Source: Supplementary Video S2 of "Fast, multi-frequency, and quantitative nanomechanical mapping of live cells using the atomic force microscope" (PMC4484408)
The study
The authors develop a faster way to map mechanical properties of live cells by atomic force microscopy (AFM), using the cantilever's mean deflection as feedback, and apply it to human MDA-MB-231 breast cancer cells in which the kinase Syk is inhibited.

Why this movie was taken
It follows one cell in culture medium at 37 °C after addition of 1-NM-PP1, which selectively inhibits the analog-sensitive Syk-AQL-EGFP the cells express. This is not fluorescence: each image is a line-by-line scan by a tip oscillated near its resonance (about 6–8 kHz), and colour shows the first harmonic oscillation amplitude (A1), a signal related to local mechanical properties. It is not a height map. No colour bar, clock or scale bar is visible in the two frames supplied; brighter probably means larger amplitude. Images were taken at 90 s intervals; the file holds about 16 distinct images, each repeated. Whether the first precedes the inhibitor is not stated, nor is the field size.

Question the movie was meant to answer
Does the oscillation amplitude map of the cell, including its periphery, change over time after Syk inhibition, and if so how, where and how soon?

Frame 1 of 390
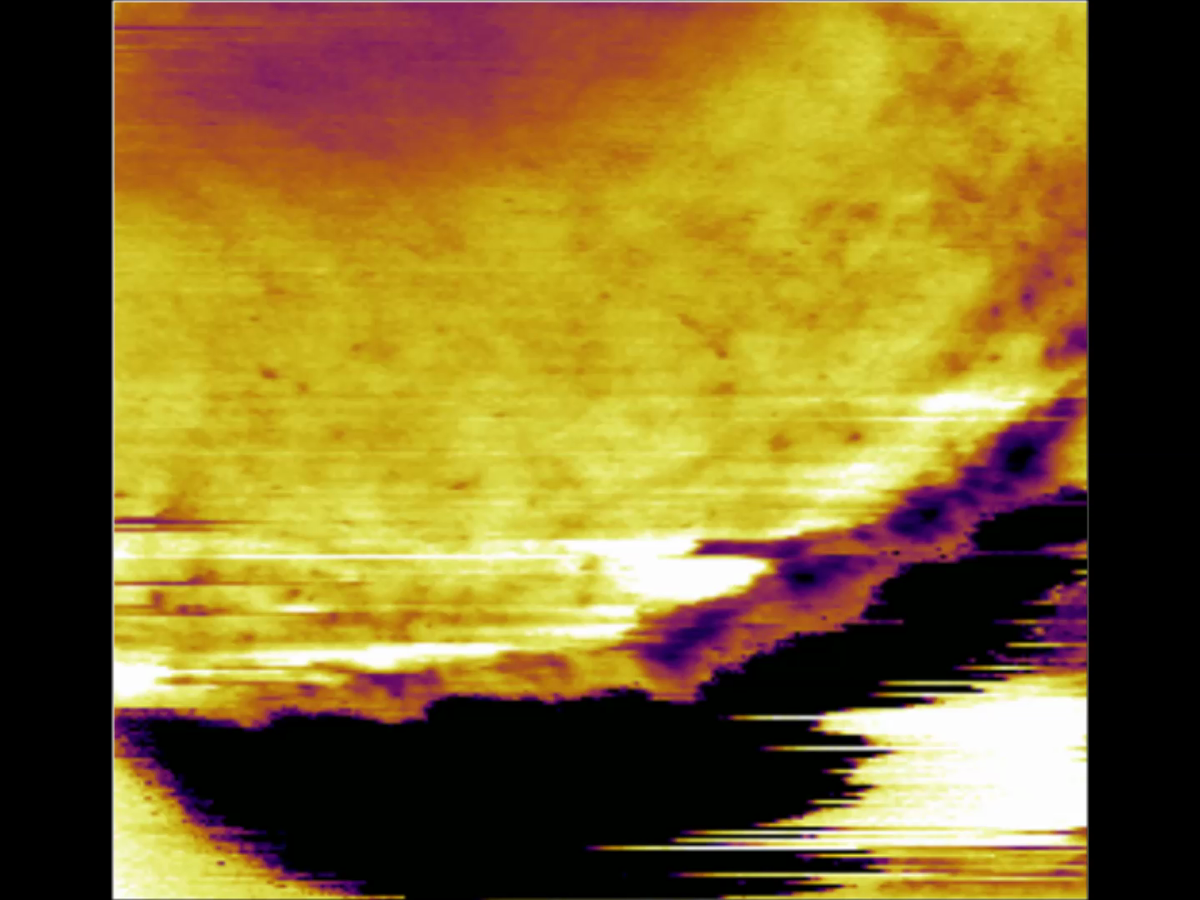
This is the margin of a living MDA-MB-231 breast cancer cell, where the actin cortex under the membrane and adhesions to the dish help set local stiffness. In other work, expressing the tyrosine kinase Syk slowed migration of Syk-negative breast cancer cells (PMC6966528), and its targets in MDA-MB-231 include actin and focal-adhesion proteins (PMC7923165). Here Syk-AQL carries an enlarged ATP pocket that 1-NM-PP1 can block, so the experiment asks whether losing its kinase activity remodels the cortex and edge.

The cell is spread, with a continuous margin along a gap where amplitude is minimal, as expected for rigid dish damping the tip. Most of its body gives high, fairly even amplitude, consistent with a soft, compliant surface. A broad patch deeper in the cell is lower; it may overlie stiffer cytoskeleton or the nucleus, but amplitude alone cannot say. Along the edge, a narrow band has low amplitude with still lower foci, probably a thin lamella containing dense actin or adhesions, although the underlying dish also makes thin regions seem stiff. Saturated streaks just inside the band may be poor tip tracking on the slope rather than very soft cytoplasm. High-amplitude areas across the gap could be neighbouring cells, though the streaked one may be lost contact. One image cannot show any drug response.

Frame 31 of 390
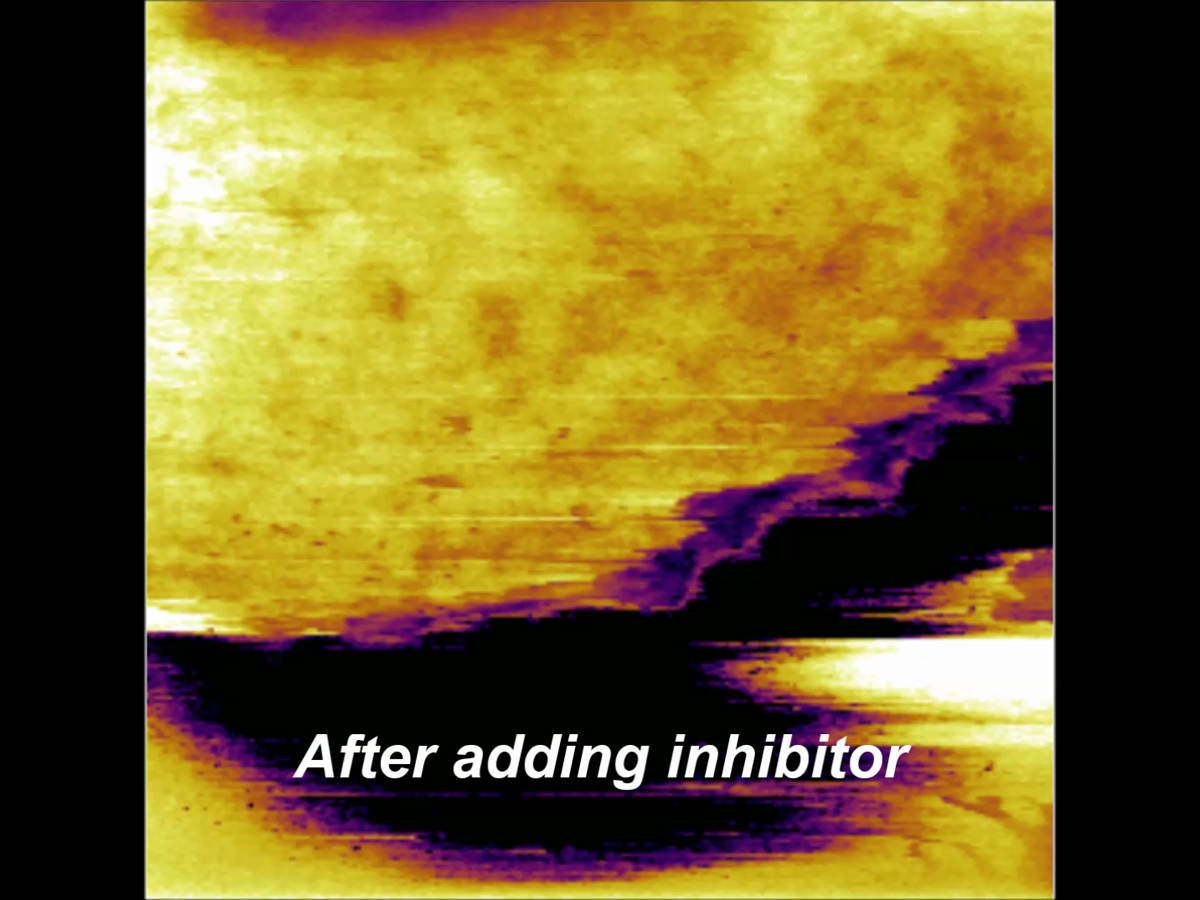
The cell's margin has drawn back and reorganised while its body has stayed spread, and the caption now places this scan after 1-NM-PP1, which makes the first scan the probable pre-drug baseline. The outer, moderately compliant skirt has largely shrunk to a thin rim, and the separate low-amplitude foci have given way to a narrower, more continuous low band with a jagged inner border. This could be early remodelling of adhesions and lamellar actin as Syk activity falls, or a thinning margin through which the tip feels more of the dish.

The retraction is real, because the dish's own texture in the companion deflection map of the same cell has stayed in place. Allowing for the slightly enlarged display of the first scan, the edge has receded by about 5% of the field width along its sloping stretch and about 2% along the straighter part. The deep low-amplitude patch has also moved inward. The saturated streaks beside the edge have mostly vanished, supporting poor tracking as their cause. The body's amplitude has risen locally on one side, possibly from softening. A single post-drug image, at an unstated delay, cannot separate Syk inhibition from ordinary edge dynamics or changed scanning conditions.

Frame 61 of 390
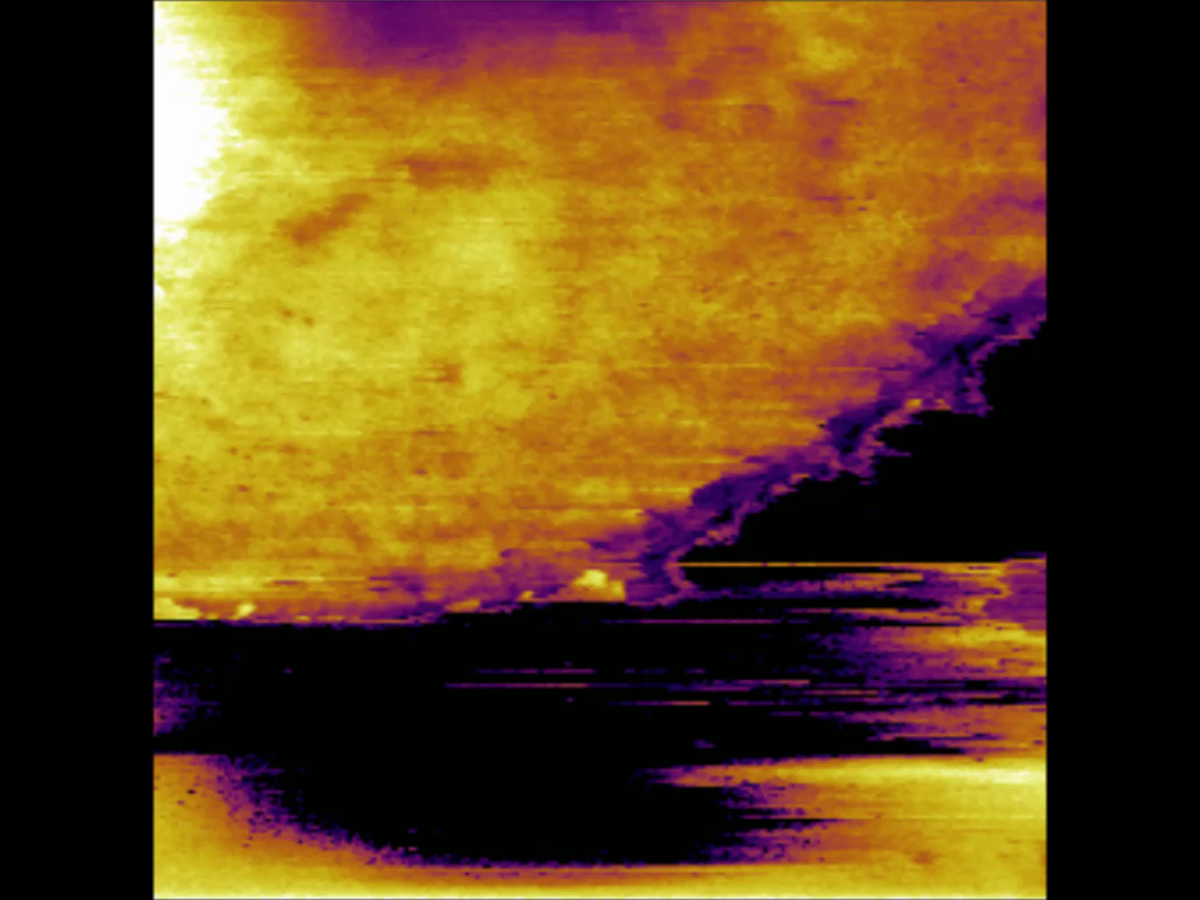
The cell's mechanical map is becoming more polarised within a single 90 s scan. Amplitude has fallen across much of the body facing the jagged margin, while it has saturated in one region on the opposite side. The earlier local rise was therefore not a general softening. Falling amplitude could mean a stiffer, more tensed cortex or a thinner cell, but a shift in the tip's drive or setpoint could also dim a whole map. The simultaneous local rise argues against a uniform shift alone.

The sloping stretch of the margin has receded by about a further 3% of the field width while the dish stays in place, so the cell is still pulling its edge in. The deep low-amplitude patch has broadened and extended the other way, toward the margin, so the cytoskeleton or nucleus beneath has probably rearranged. The low edge band persists with its thin, more compliant rim, so the edge adhesions have not obviously collapsed. Across the gap, abrupt line-by-line changes suggest intermittent tip contact rather than a neighbour retracting. Syk inhibition remains a possible cause, not a demonstrated one.

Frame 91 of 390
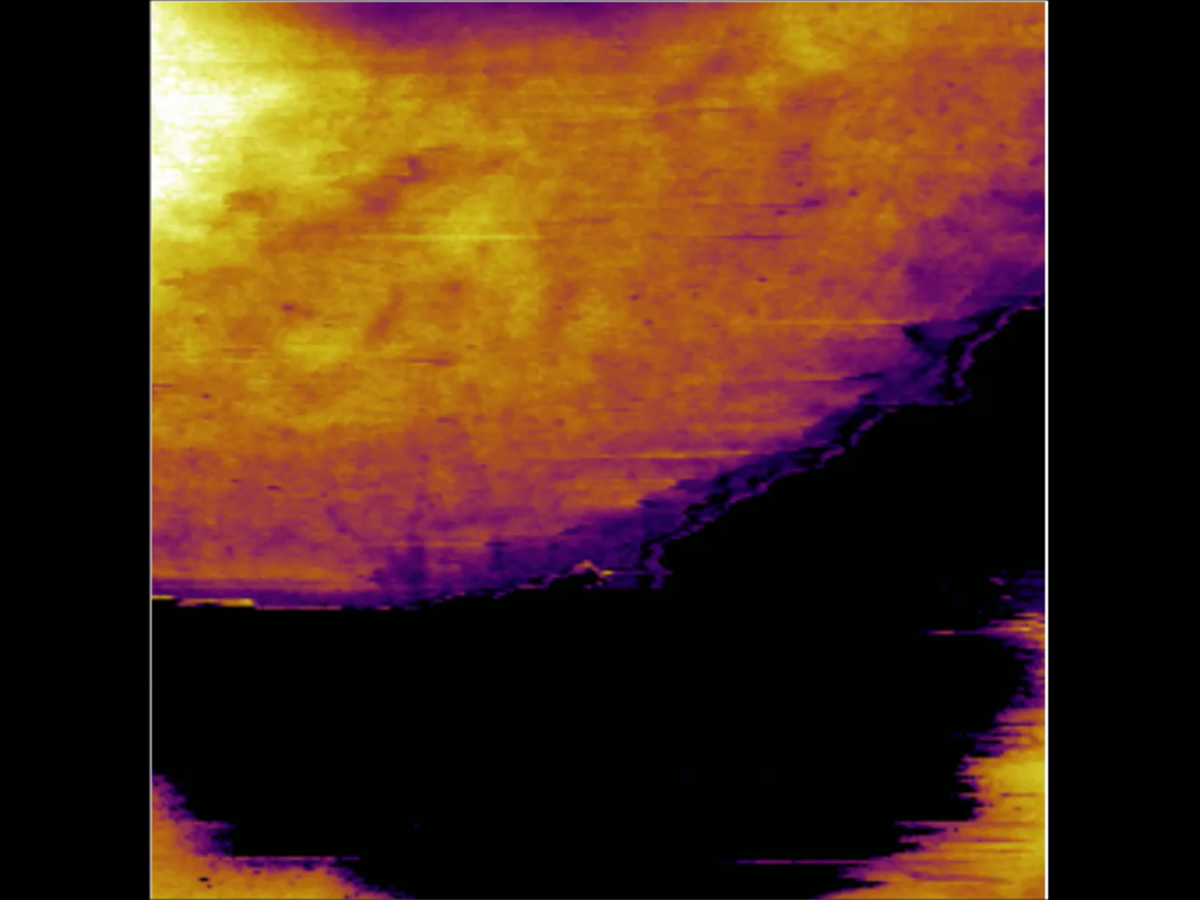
The cell's marginal zone now looks mechanically stiffer over a broader area. Amplitude has dropped across most of the body, most strongly in a belt behind the margin, where the low band has spread inward, and the companion map of storage modulus rises along the same belt. At the same time the rim has shrunk to a fine, smoother line. Tighter cortical and lamellar actin could do this, as could a flattening edge that lets the tip feel more dish. Syk inhibition might drive either.

The saturated region opposite the margin has also dimmed, so this step looks less like redistribution and more like a general fall with an edge bias. A firmer-pressing tip could cause that too: signal across the gap has pulled back on both sides, so much of it was probably lost contact rather than neighbouring cells.

Body texture and most of the margin have moved inward together by only about 1% of the field width while the dish keeps its position. Retraction has therefore slowed rather than stopped, and the deep patch's earlier independent rearrangement finds no further support.

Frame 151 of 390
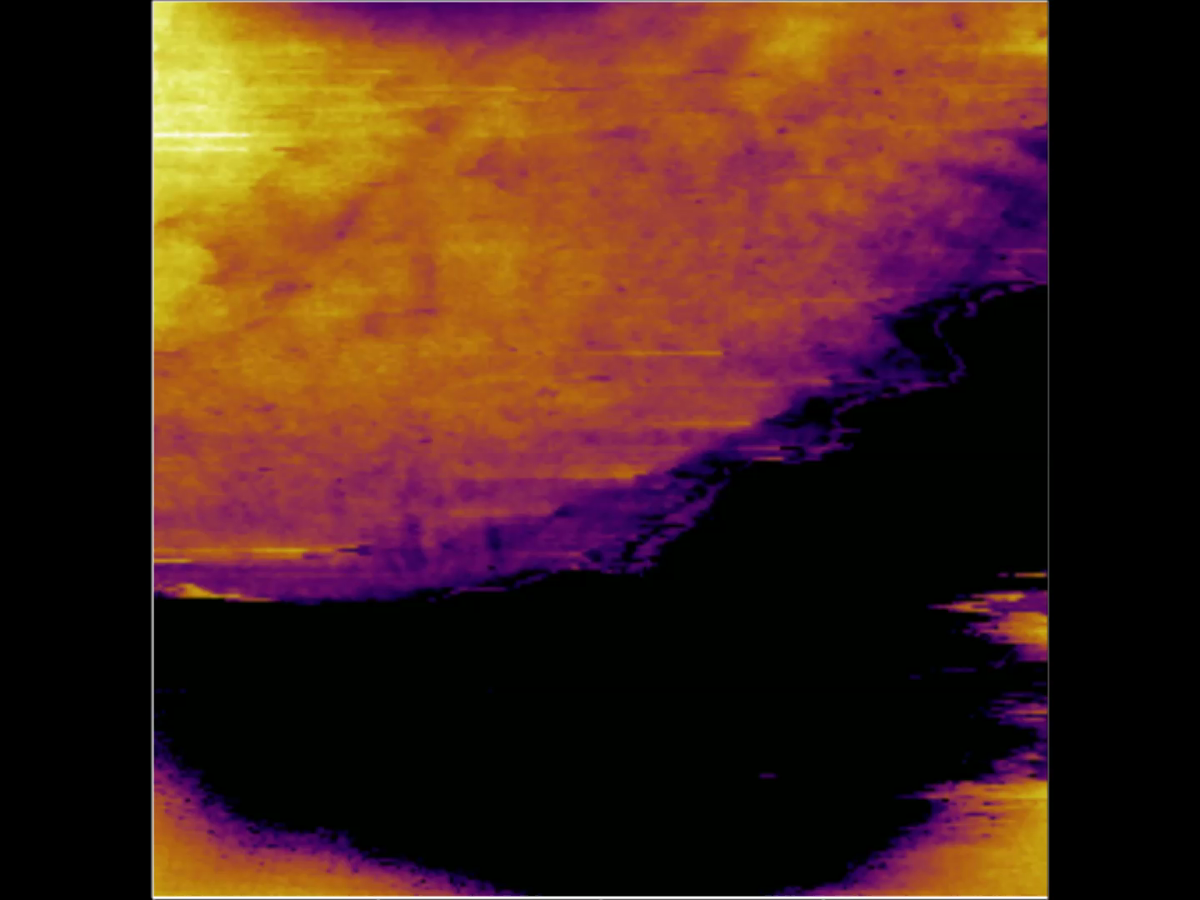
The cell's mechanical change is now concentrating in one part of its marginal zone, where the low-amplitude belt keeps deepening and spreading inward over two scans. The high-amplitude region opposite has dimmed further and is no longer broadly saturated, while mid-body changes are slight. This could reflect local cortical stiffening or the lamella flattening onto the dish.

The edge itself has become scalloped: where the rim was nearly straight, it now loops around pockets of near-minimal amplitude. These pockets coincide with the strongest signal in the companion deflection map, so they are cell material rather than bare dish, probably very thin or strongly attached lamella with dense actin. Thicker cytoplasm may be drawing back unevenly between adhesions. The outer boundary recedes by about 3–4% of the field width at that end of the margin, mostly in the first scan, while a protruding corner and the straighter part barely move. The dish stays in place, so this is local net retraction.

Across the gap, signal withdrew and then returned with a smoother contour, so it still cannot be read as neighbour movement. Progressive edge remodelling fits Syk inhibition, but without an untreated control, spontaneous edge dynamics fit too.

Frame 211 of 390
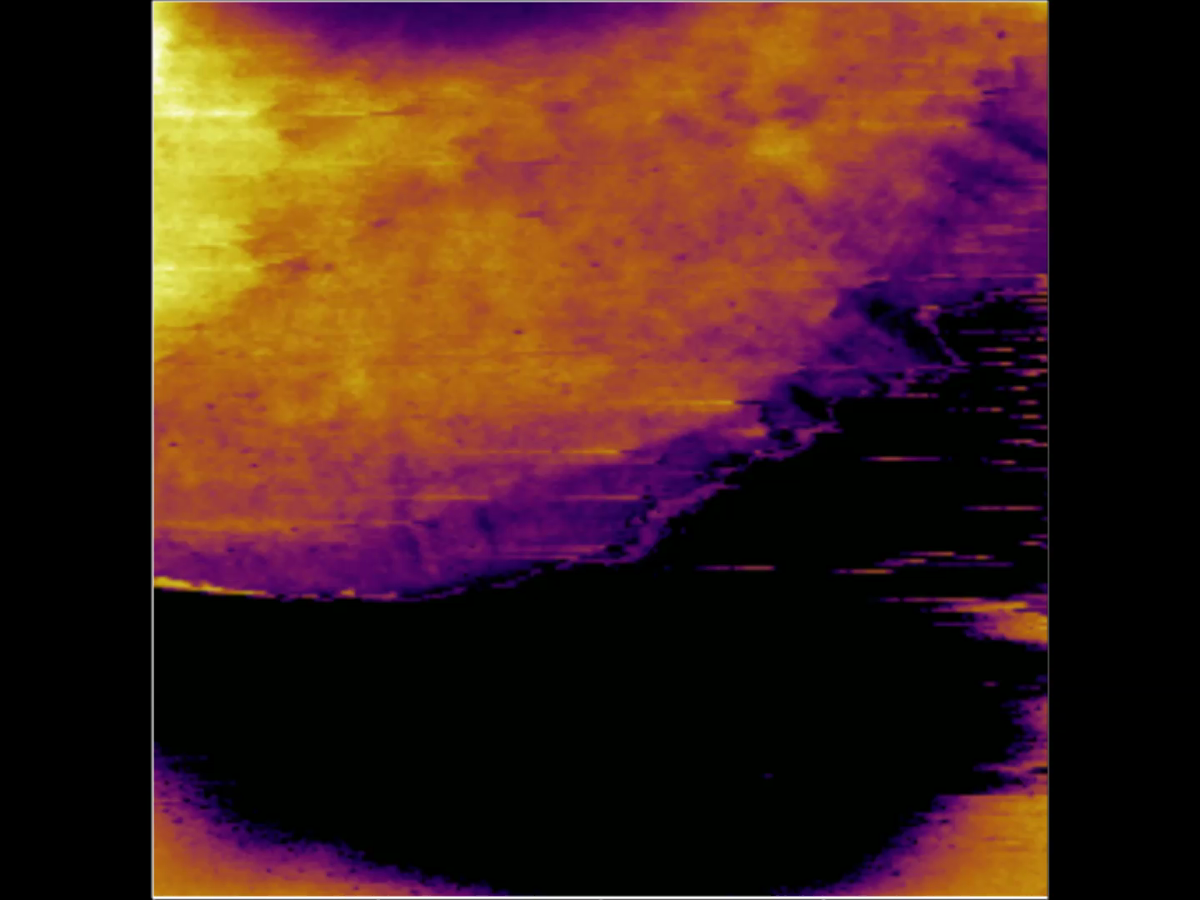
The cell's marginal zone is widening because its inner structures move inward while the outer edge largely stays put. Dark streaks and a compliant patch behind the scalloped margin move toward the body, mostly in the first of about two scans, yet the outermost corner of the rim barely shifts. A mark on the dish also holds position, so a moved scan field cannot easily explain this. Lamellar actin is probably being drawn centripetally, or thicker cytoplasm is withdrawing, while adhesions hold the edge. The near-minimal pockets have narrowed into slits, with slightly higher-amplitude material around them, so the scallops keep changing shape.

The low-amplitude belt reaches further inward, but the opposite region has become higher and broader again. This weakens my earlier reading of a general amplitude fall and favours lasting change at the edge, by stiffening or thinning. New line-by-line flashes beside the margin are probably unstable tip contact, not protrusions. Reduced Syk activity could contribute, but the cause remains unproven.

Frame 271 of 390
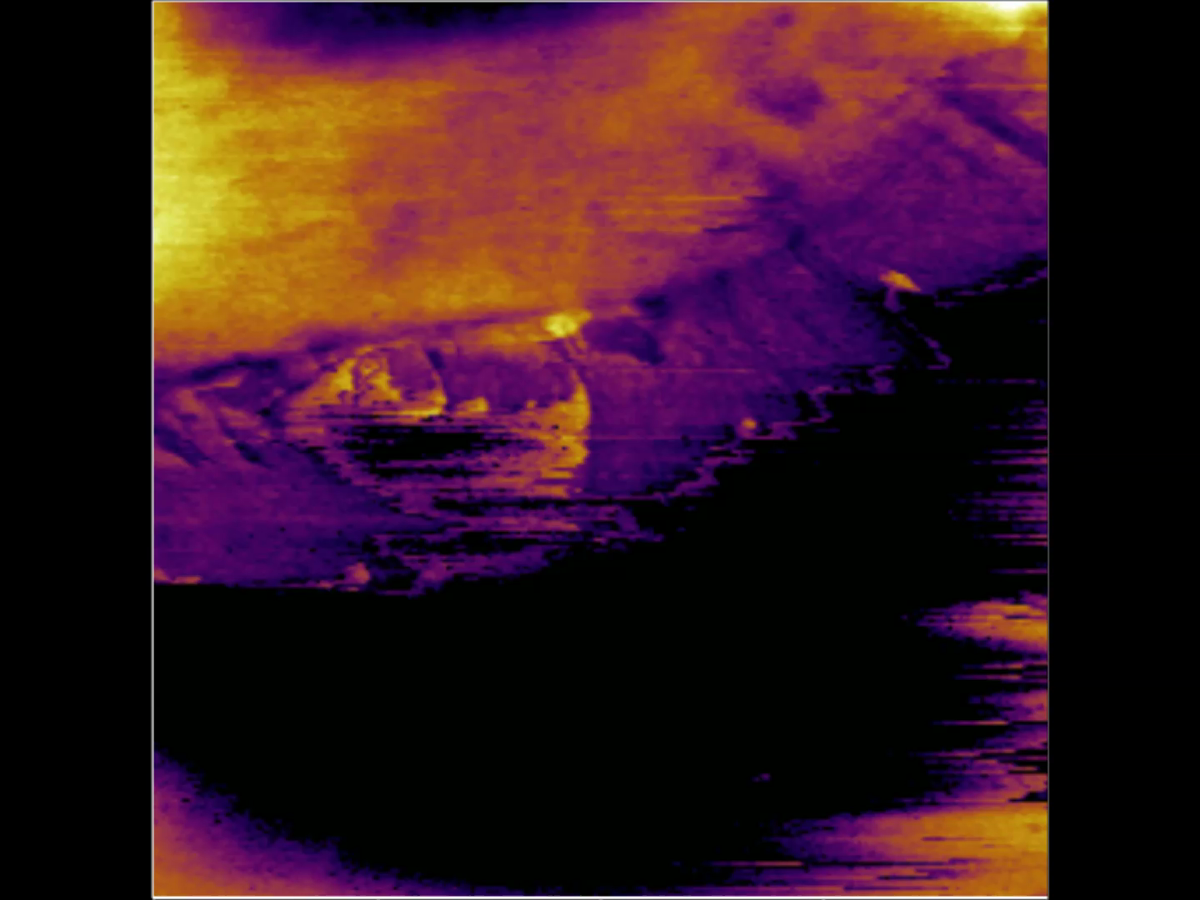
The cell's thicker body has pulled away from its margin in two steps, leaving a thin, still-attached sheet that has apparently opened. In the first scan, the low-amplitude belt widens mainly at the already scalloped end, where oblique low streaks appear. In the second, separation spreads along the rest of the edge. High-amplitude cytoplasm now ends at a sharp, oblique boundary well inside the almost unmoved outer edge. Probably cortical tension, or tension on actin bundles, overcame local anchorage while outer adhesions held. The oblique streaks match straight strands in the companion deflection map, some reaching the corners of the scalloped edge, so they are probably actin bundles under tension, though folds remain possible.

Within the sheet, a near-minimal pocket bordered by high-amplitude material resembles a hole exposing dish, with loose membrane or cytoplasm around it. Line-by-line streaking there suggests unstable contact, and the tip may have torn or dragged a weakened lamella. This favours thinning over cortical stiffening as the main cause of the belt's earlier inward spread. Reduced adhesion or altered contractility after Syk inhibition fits, but scanning damage does too.

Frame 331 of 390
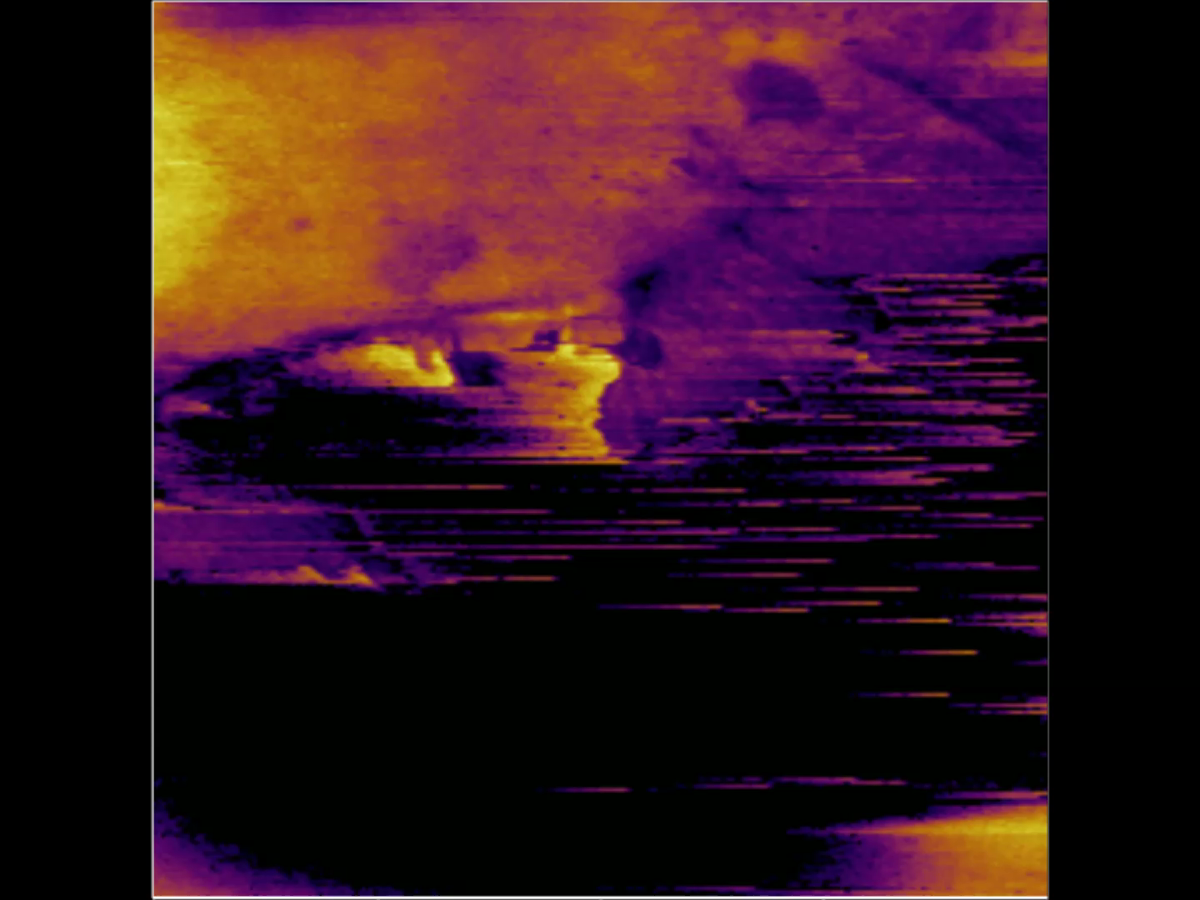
The cell's opened margin is now failing as a sheet, and it breaks up unevenly. The breakthrough comes in the first new scan, with further erosion after. The near-minimal pocket has enlarged sideways and broken through the outer strip into the gap, strengthening the reading that it was a hole exposing dish. At one end a strip of lamella keeps its outer edge in place but loses inner area in both scans and is linked to the body only by a narrow strand, so surviving adhesions probably hold it. At the other, the sheet persists with its oblique low streak.

High-amplitude flaps beside the opening are probably detached, soft membrane and cortex recoiling or folding. The thick body's edge beside the hole has barely moved, so this step is more tearing than retraction; only beyond the hole does the low belt creep further inward. Line-by-line flashes now cross the torn zone and the ground beside the sheet, consistent with the tip catching loose material. Syk inhibition may have weakened anchorage, but scanning damage is now harder to exclude.

